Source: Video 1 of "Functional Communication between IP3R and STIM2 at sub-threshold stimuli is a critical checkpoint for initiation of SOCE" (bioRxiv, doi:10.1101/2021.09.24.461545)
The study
STIM2 sits in the membrane of the endoplasmic reticulum (ER) and senses the calcium level inside it. The authors used CRISPR/Cas9 to attach the fluorescent protein mVenus to the cells' own STIM2, avoiding overexpression, and ask how STIM2 is arranged and regulated in unstimulated and stimulated cells.

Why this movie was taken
It is part of the basic description of tagged STIM2 with a low dose of agonist. The cells are the STIM2 knock-in HEK293 line with no other treatment. Single greyscale panel: bright signal is mVenus-STIM2, imaged by TIRF microscopy, which shows only a thin layer next to the coverslip, at and just beneath the plasma membrane. Frames are 10 s apart; the printed clock (min:s) runs from 00:00 to 04:50. The label reads "Basal" before stimulation and "1µM CCh" after carbachol, a calcium-mobilizing agonist, is added at about 2 min (frame 12 in the legend). No scale bar is visible in the frames supplied.

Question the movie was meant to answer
What do the pattern, brightness and movement of STIM2 near the plasma membrane look like before and after low-dose carbachol, and does anything differ between the two periods?

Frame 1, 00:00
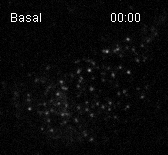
In these HEK293 cells, STIM2 spans the ER membrane, with a calcium-sensing EF-hand domain in the lumen and a cytosolic tail. Other work shows that when luminal calcium falls, STIM proteins change shape and cluster, and their basic tail binds phosphoinositides such as PIP2 in the plasma membrane. This traps them at ER-plasma membrane junctions, where they can gate Orai channels and refill the store. STIM2 binds calcium weakly enough that some of it is active even with nearly full stores. Carbachol should act through muscarinic receptors, Gq and phospholipase C to make IP3, which opens ER calcium channels; a low dose tests whether modest signalling adds to, moves or brightens the STIM2 already near the membrane.

Before any agonist, STIM2 is already clustered close to the plasma membrane: dozens of separate mVenus puncta are scattered across the cell footprint, a few much brighter than the rest, some paired or elongated. They are probably pre-formed clusters at ER-plasma membrane junctions, although neither junctions nor Orai are labelled. The faint haze between some puncta may be unclustered STIM2 in nearby ER. Because the tag is on the endogenous protein, overexpression cannot explain this clustering. One frame cannot show whether the puncta are anchored or mobile.

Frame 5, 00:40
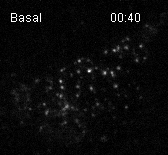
Resting STIM2 forms a mixed population: some clusters hold their place while others come and go within 10-20 s. The brightest punctum, near the middle of the footprint, stays put throughout and brightens over the first 20-30 s. A neighbour just below it also persists, brightening and then dimming again. Such clusters are probably anchored at lasting ER-plasma membrane junctions, gaining and losing STIM2 molecules. Elsewhere, one bright punctum is gone by 00:10, another flares near the lower part of the footprint at 00:20 and soon fades, and a new one stands out beside an existing elongated cluster by 00:40.

These short-lived puncta could be assembling and dispersing, sliding within the ER, or riding on ER that moves in and out of the thin TIRF layer; 10 s sampling cannot separate these. The clusters together also carry about a quarter more signal at 00:30-00:40 than at 00:00-00:20, from real gain or from the ER or focus settling. Neither the turnover nor this early rise needs agonist, so only a change beyond both could be credited to carbachol.

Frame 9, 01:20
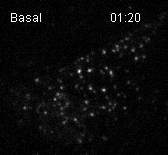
Resting STIM2 clusters keep reusing the same places near the plasma membrane while the amount of STIM2 seen at each place changes within 10-20 s. The brightest mid-footprint punctum dims by 00:50 and further by 01:00, then regains most of its signal in place by 01:10. Its left-hand neighbour brightens as the first dims at 00:50, and by 01:20 it is one of the brightest clusters; such opposite changes argue against a focus shift. The cluster below the brightest one nearly vanishes at 01:10 and returns by 01:20. Just to its right, a faint punctum fades, then reappears much brighter at the same spot.

This return to fixed sites suggests that some apparent losses are not the end of a junction. Probably STIM2 leaves and re-enters a lasting contact, or the ER there moves slightly in and out of the TIRF layer. Other clusters look less stable, including the bright one left of the elongated cluster, which is lost at 00:50 and returns only faintly. After its early rise, the resting pattern now fluctuates without a clear net gain.

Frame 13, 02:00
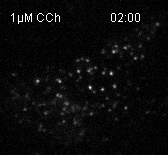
Resting STIM2 keeps turning over at fixed sites up to the switch to carbachol, and the first frame labelled with agonist shows no clear break from that pattern. The cluster right of the one below mid-footprint is lost at 01:30, faint by 01:50 and bright again by 02:00. This supports a lasting contact that STIM2, or the ER carrying it, leaves and re-enters. The faint site just up and right of it brightens steadily to a peak at 01:50, so clusters can grow strongly without agonist. Meanwhile the two earlier brightest clusters dim, and one near the left edge flares only at 01:40.

At 02:00 the cluster below mid-footprint is the brightest, but other puncta are weaker and the brightening stays within the basal flicker. Carbachol has probably acted for only seconds, perhaps too briefly for IP3-driven calcium release to lower luminal calcium locally and recruit more STIM2. One frame cannot tell a slow response from none.

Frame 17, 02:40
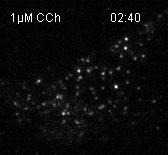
Forty seconds into low-dose carbachol, STIM2 is still redistributing among individual sites near the plasma membrane, and the first sign of a net gain appears. Many clusters weaken at 02:10, then some recover while others fade, so the dip did not start a lasting loss; a brief focus change could contribute to it. The cluster below mid-footprint nearly disappears by 02:20, partly returns at 02:30 and is faint again by 02:40, as its right-hand neighbour also fades. The site up and right of that neighbour instead brightens steadily from 02:10 to become the brightest, and two clusters in the upper-right arm also strengthen.

By 02:40 the clusters together carry about a quarter more STIM2 signal than their resting level after 00:30, more than in any basal frame. Probably IP3 has lowered luminal calcium modestly, enough for STIM2's weak calcium binding to release more of it into clusters. Yet the bright site also climbed before agonist, and one frame does not make a trend; without a calcium readout, this link is a guess.

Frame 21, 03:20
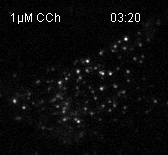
Eighty seconds into low-dose carbachol, STIM2 is still being shuffled between sites near the plasma membrane, but the clusters as a whole now hold more of it. Their summed signal stays about a quarter above the resting level from 02:50 to 03:20, above every basal frame, while the haze between them rises only about 5%. The gain is uneven. The site that had grown into the brightest cluster fades by 03:00, returns strongly at 03:10 and weakens again by 03:20, so its own rise looks like flicker. The cluster just to its left regains STIM2 from 03:00 onward. In the upper-right arm, one of the two strengthened clusters steadily fades, while the other dips at 03:10 and recovers in place.

A cluster along the upper edge stays bright from 03:00 to 03:20, and one at the left edge, first distinct at 02:20, is among the brightest by 03:20. Three puncta in a row briefly brighten at 02:50, perhaps on one ER tubule approaching the membrane. A modest fall in luminal calcium probably adds STIM2 to contacts while exchange continues. These frames show neither ER calcium nor STIM2 activation, and sharper focus could add to the gain.

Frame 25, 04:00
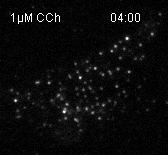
Two minutes into low-dose carbachol, STIM2 is building up across the set of contacts near the plasma membrane while individual sites still rise and fall. Clusters together carry about 40% more signal than at rest, and 34-39 are bright where about 25 were before. One faint cluster in the upper middle of the footprint grows from 03:30 into one of the brightest by 03:50 and stays bright at 04:00. Over the same period the bright upper-edge cluster dims, is lost by 03:50 and returns only faintly. A central cluster drops sharply by 03:30 and stays dim, while a group toward the lower left gains STIM2, one member brightening sharply at 04:00.

Other sites barely change: the brightest cluster in the upper-right arm and one near the left edge persist throughout, probably at stable ER-plasma membrane junctions. Losses at some sites argue against a uniform focus shift as the whole explanation, although the clusters are also slightly sharper than before. The surrounding haze has risen only about 5%, so STIM2 is probably concentrating into clusters rather than the whole ER approaching the membrane. A small fall in luminal calcium would do this, since STIM2 responds to slight depletion, but calcium was not recorded.

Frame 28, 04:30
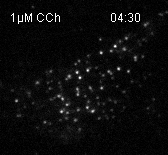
Two and a half minutes into low-dose carbachol, STIM2 still gains at some contacts and loses at others, but the gains outweigh the losses: clusters together hold roughly half as much signal again as at rest. The upper-middle cluster that grew earlier dips at 04:10 and recovers in place by 04:20, while its upper-left neighbour strengthens gradually to 04:30. A faint cluster right of centre brightens at 04:10 and remains visible, but a bright one in the upper middle fades by 04:10 and stays weak. The long-bright arm cluster dims from 04:10, so its contact may last while its STIM2 content changes.

One bright lower-left cluster shifts slightly sideways between 04:10 and 04:20, perhaps with its ER or by redistribution between close sites. Two central puncta joined by faint signal at 04:20-04:30 may share an ER tubule. The exchange seen at rest thus continues on top of a slow build-up. Probably modest store depletion favours STIM2 staying at contacts, though a drift already present before agonist could contribute.

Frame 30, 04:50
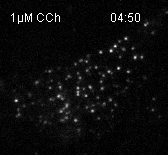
Nearly three minutes into low-dose carbachol, the cell has more STIM2 in clusters near the plasma membrane than at any time before agonist, even though single contacts keep exchanging it. At 04:40-04:50, 42-45 clusters are bright, against about 25 at rest, and their summed signal is up by more than half, while the haze between them is up by only 4-8%. The upper-middle neighbour that had strengthened gradually loses most of its signal by 04:40, and the cluster beside it dims by 04:50, so neither gain lasted. Lower down, one cluster stays bright until 04:40 and then nearly fades, while an upper-edge cluster strengthens at 04:50. The left-edge site dips and recovers in place, again suggesting a lasting contact with changing STIM2 content.

The joined central puncta now resolve as a short column of three, compatible with closely spaced contacts on one ER tubule. Clusters remain small and separate, so this is a graded addition rather than mass merging. It fits mild store depletion drawing more STIM2 into junctions, but this movie shows neither calcium nor Orai activity, and one cell without a vehicle control cannot prove that carbachol caused it.

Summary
STIM2 spans the ER membrane and senses luminal calcium. In other work, it is already clustered at ER-plasma membrane junctions in resting cells and gathers further as stores empty [PMC11506743]. Here, endogenous mVenus-STIM2 forms dozens of separate clusters near the plasma membrane at 00:00, before agonist. Through the basal period, clusters gain and lose STIM2 within 10-20 s, often at the same places: the brightest mid-footprint cluster dims by 01:00 and largely recovers by 01:10. Probably STIM2 exchanges at lasting junctions, or the ER there moves slightly within the TIRF layer. Total clustered signal rises early, by 00:30, then stays roughly level until agonist.

Carbachol, labelled from 02:00, should make IP3 and release ER calcium. For about 30 s little changes overall. From 02:40 the clustered signal climbs slowly to the end, while single sites still flicker: one is the brightest at 02:40 but weakens by 03:20. Clusters stay separate, without mass merging. Probably a modest fall in luminal calcium adds STIM2 to junctions, but neither calcium nor Orai activity was recorded.

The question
Before carbachol, STIM2 forms scattered clusters of uneven brightness that flicker largely in place (00:00-01:50). Afterwards, the general layout is similar, but more clusters are bright: about 25 per frame at 00:30-01:50, unchanged at 02:00-02:30, then about 32 at 02:40-03:20 and 40 at 04:10-04:50. Their summed signal rises by about half and the haze by only about 6%. Movement also eases a little: of the 25 brightest clusters, 53% are found in place 10 s later before agonist and about 65% after 03:10. The answer is therefore yes, a gradual, moderate gain without dramatic rearrangement. In the study's companion movie labelled 100 µM, clustered signal more than doubles; in the E-Syt2/3 knockdown cell, 1 µM gives only a brief rise. The cause remains uncertain here: signal also rose in the first 30 s without agonist, clusters sharpen by about 6%, and this is one cell. Replicates and a vehicle control are needed.

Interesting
1. Some STIM2 sites outlast the flicker, and more do so later. Sites occupied in all six frames of a minute rise from 8 and 18 in the two basal minutes to 34 in the last. They may mark durable junctions that hold STIM2 longer under mild depletion, though brighter clusters are also easier to find again. I am moderately sure; label junctions with MAPPER, track faster and photobleach single clusters.

2. Neighbouring sites can change in opposite directions, as at 00:50. They might compete for a shared local pool of STIM2, but across close pairs the anticorrelation is very weak (about -0.1) and background subtraction alone could produce it. My confidence is low; photoactivate STIM2 at one site to see whether it reaches the next.

3. Near the left edge, a new cluster becomes distinct at 02:20, is among the brightest from 03:20 to 04:00 and is bright again at 04:50, while the haze around it does not fall. A new junction might have formed, or STIM2 might have filled one already there. I am fairly sure of the change but not of the cause or any link to carbachol; image a junction marker alongside STIM2, with and without agonist.

